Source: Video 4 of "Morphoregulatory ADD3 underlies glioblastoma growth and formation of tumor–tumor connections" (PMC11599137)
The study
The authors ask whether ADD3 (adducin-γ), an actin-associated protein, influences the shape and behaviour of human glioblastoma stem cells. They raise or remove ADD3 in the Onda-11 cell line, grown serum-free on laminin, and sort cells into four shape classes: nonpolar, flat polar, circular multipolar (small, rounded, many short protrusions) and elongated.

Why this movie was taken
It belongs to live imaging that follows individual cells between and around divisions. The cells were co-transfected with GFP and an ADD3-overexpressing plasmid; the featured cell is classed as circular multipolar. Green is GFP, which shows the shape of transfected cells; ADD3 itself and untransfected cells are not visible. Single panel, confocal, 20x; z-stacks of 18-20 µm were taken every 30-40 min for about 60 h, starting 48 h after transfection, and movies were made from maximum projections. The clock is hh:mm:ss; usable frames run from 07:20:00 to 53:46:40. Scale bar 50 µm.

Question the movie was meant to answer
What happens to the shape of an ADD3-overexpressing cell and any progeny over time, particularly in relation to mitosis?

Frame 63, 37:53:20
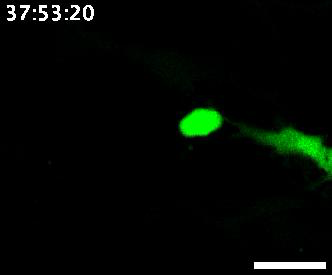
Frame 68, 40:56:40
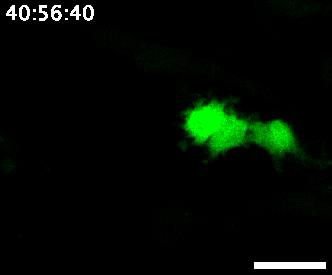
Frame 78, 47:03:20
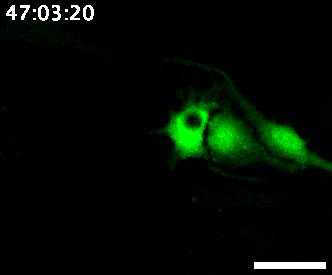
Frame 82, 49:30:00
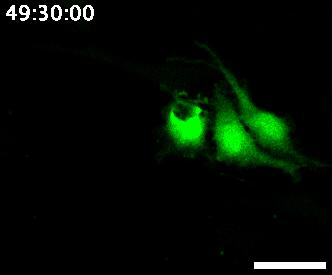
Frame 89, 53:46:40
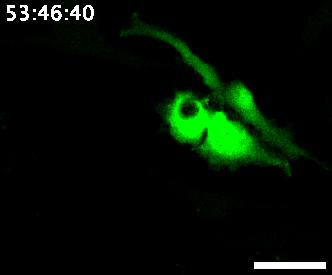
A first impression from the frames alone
A stable, round, GFP-free compartment about 11 µm wide appears in one daughter a few hours after mitosis. Seen: no disc is visible at 40:56-42:46. The notes record an edge notch at 44:00, and by 45:13 a sharp round disc is ringed by bright cytoplasm. It keeps its size for over 8 h while the body becomes cup-shaped. Its sister and the neighbouring cell lack one. Known: free GFP normally fills the nucleus, so an ordinary nucleus is a poor explanation; in entosis or cell cannibalism an inner cell sits in a large vacuole. Inference: the notch-then-ring sequence fits the rim closing round something outside the cell, such as an unlabelled cell, better than slow swelling of an internal vacuole. A macropinocytic or methuosis-like vacuole, or a simple hole through the cell, remains possible.

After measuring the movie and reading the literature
Dark pocket forms in one tumour daughter cell
In one glioblastoma daughter cell, four to five hours after division, a round unlabelled space about 11 µm wide appeared at the cell edge beneath an arched green rim and stayed until the movie ended about nine hours later; whether it was sealed, and what it held, cannot be seen.

What is missing comes first: the test of closure above and below needs single z-planes, and the test of contents needs a DNA, membrane or fluid marker. Neither can be run on a one-colour projection. The evidence is one event, in 1 of 3 bright cells of this movie and 1 of 5 movies.

The disc itself is real. A round GFP-free area appears at the upper edge of one daughter at 44:36, four to five hours after cytokinesis, and is present in every usable frame after that, over nine hours. Its mean diameter is 10.3-11.7 µm with no trend. A ring detector found it in 15 frames, found nothing comparable in the four other movies, and recovered 50 of 52 artificial holes placed in them.

Its onset leans towards the first reader's reading. In frame 73 a dark groove separates the body from a faint cap; in frame 74 the cap arches over a full-size notch; by frame 76 the ring is complete. Gradual swelling should start small, though only one intermediate frame exists. Against a sealed compartment, the outer rim drops below threshold in frames 83, 85 and 86.

What was surrounded is unknown. A whole living cell is unlikely: rounded cells here are 19-22 µm wide and intact nuclei in Fig 3A about 18-21 µm, while freshly internalised cells in entosis keep their size. A dim green neighbour touched this spot and left intact. Fig 3A shows compact, very bright DAPI bodies of about 9 µm, one apparently inside the outline of an ADD3-overexpressing cell, so dead-cell material is my best single guess, at about 35%. A fluid-filled macropinosome is close behind at 25%: V5 has small vacuoles. An open pocket is as likely as fluid: the mother curved processes round dark gaps, and Fig 3A shows a window in one cell and another curved round an untransfected nucleus.

The passages I read do not discuss the disc, and the Fig 4D panel of this cell stops before it forms. Fig S4 does not show it. Entosis in adherent cancer cells is the nearest paper I opened; mitosis-linked entosis, where the dividing cell is the one engulfed, and giant macropinocytic vacuoles are also published. One search found no link between ADD3 and engulfment, and this movie cannot make one.

The authors' stacks have a 1 µm z-step, so frames 72-76 could show closure. For now this is a confirmed image with an untested engulfment reading.

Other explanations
1. Fluid-filled macropinosome or unilocular vacuole formed by ruffle closure: about 25%. For: cap, round shape, small vacuoles in V5; glioblastoma cells are known for macropinocytic vacuoles (abstracts). Against: about 11 µm within one 37-min step, single, no shrinkage in 9 h.
2. Open window or pocket between cell arms, possibly round part of an unlabelled neighbour: about 25%. For: the mother cell arched processes round dark gaps for hours (frames 19-52); Fig 3A shows a nucleus-free window in one GFP cell and a GFP cell curved round an untransfected nucleus; centre signal is only 7-18% of the ring after frame 74; the rim lapses below threshold in three frames. Against: nearly constant round shape while the host changed shape and moved; residual centre signal (17-37) is above the 0-10 in much of the open gap beside it in frames 82-85, though scatter from a saturated ring could do this.
3. Entosis or engulfment of a whole live cell: about 5%. Against: the disc is far smaller than a rounded cell, and stage-1 inner cells keep normal size (PMC5624876).
4. Internal swelling vacuole with no surface event: about 7%. Against: groove-and-cap onset and full size at once. A faster swelling within one 37-min step is not excluded.
5. GFP-excluding nucleus: about 2%. GFP is brightest over the presumed nuclear region of other cells, and the sister has no such disc.
6. Imaging artefact: under 1%. The disc persists in 16 changing frames, and saturation cannot make a dark disc.

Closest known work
Nearest opened paper: PMC5624876, time-lapse and EM of entosis in adherent A431 and MCF7 cells at 1.5-2% of cells, a round inner cell in a large vacuole. Same: a round compartment in an adherent cancer cell lasting hours. Differs: a whole inner cell is shown, of larger size, not glioblastoma. What is left as new: only an unlabelled, unproven example in one Onda-11 daughter.
PMC5505699 (opened): mitosis-driven entosis in adherent epithelial cells. Differs: the dividing cell is the one engulfed; here the daughter would be the host, 4-5 h later.
PMC11542918 (opened): one giant unilocular vacuole by macropinocytosis-like invagination after actin disruption in suspended mammary cells. Same: single giant vacuole. Differs: it arises by fusion of small vacuoles, and adherent cells did not form it.
PMC6335761 and PMC3118192 (not opened; abstracts): drug-induced methuosis in glioblastoma; many vacuoles, unlike one stable disc.
PMC9632905, PMC6695441 and PMC11217441 (not opened; abstracts): engulfment by senescent tumour cells, phagocytosis by ordinary cells, glioblastoma cells engulfing neutrophils.
The adducin-plus-vacuole/entosis search returned no paper linking ADD3 to engulfment; one search is weak evidence.

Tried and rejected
Dim GFP neighbour as inner cell: it reaches the daughter's upper edge at frames 69-75, where the disc forms, but moves away whole by frames 76-80 and returns, so it was not swallowed. Contact may be incidental.
Centre darkness as proof of a hole or of a sealed vacuole: a thin face-on film could give the 17-37 residual, and so could scatter (inference), so undecided.
Host footprint growth (642 to 870 µm², frames 73-77) as volume gain: rejected because the mask is cut at the touching sister. Taken at face value it would suit either uptake or an internal vacuole.
Dark gap beside the mother (frames 19-52) as the same object: elsewhere and variable in shape.
The detector also fired on the gap between the daughters, so hits were checked by position.

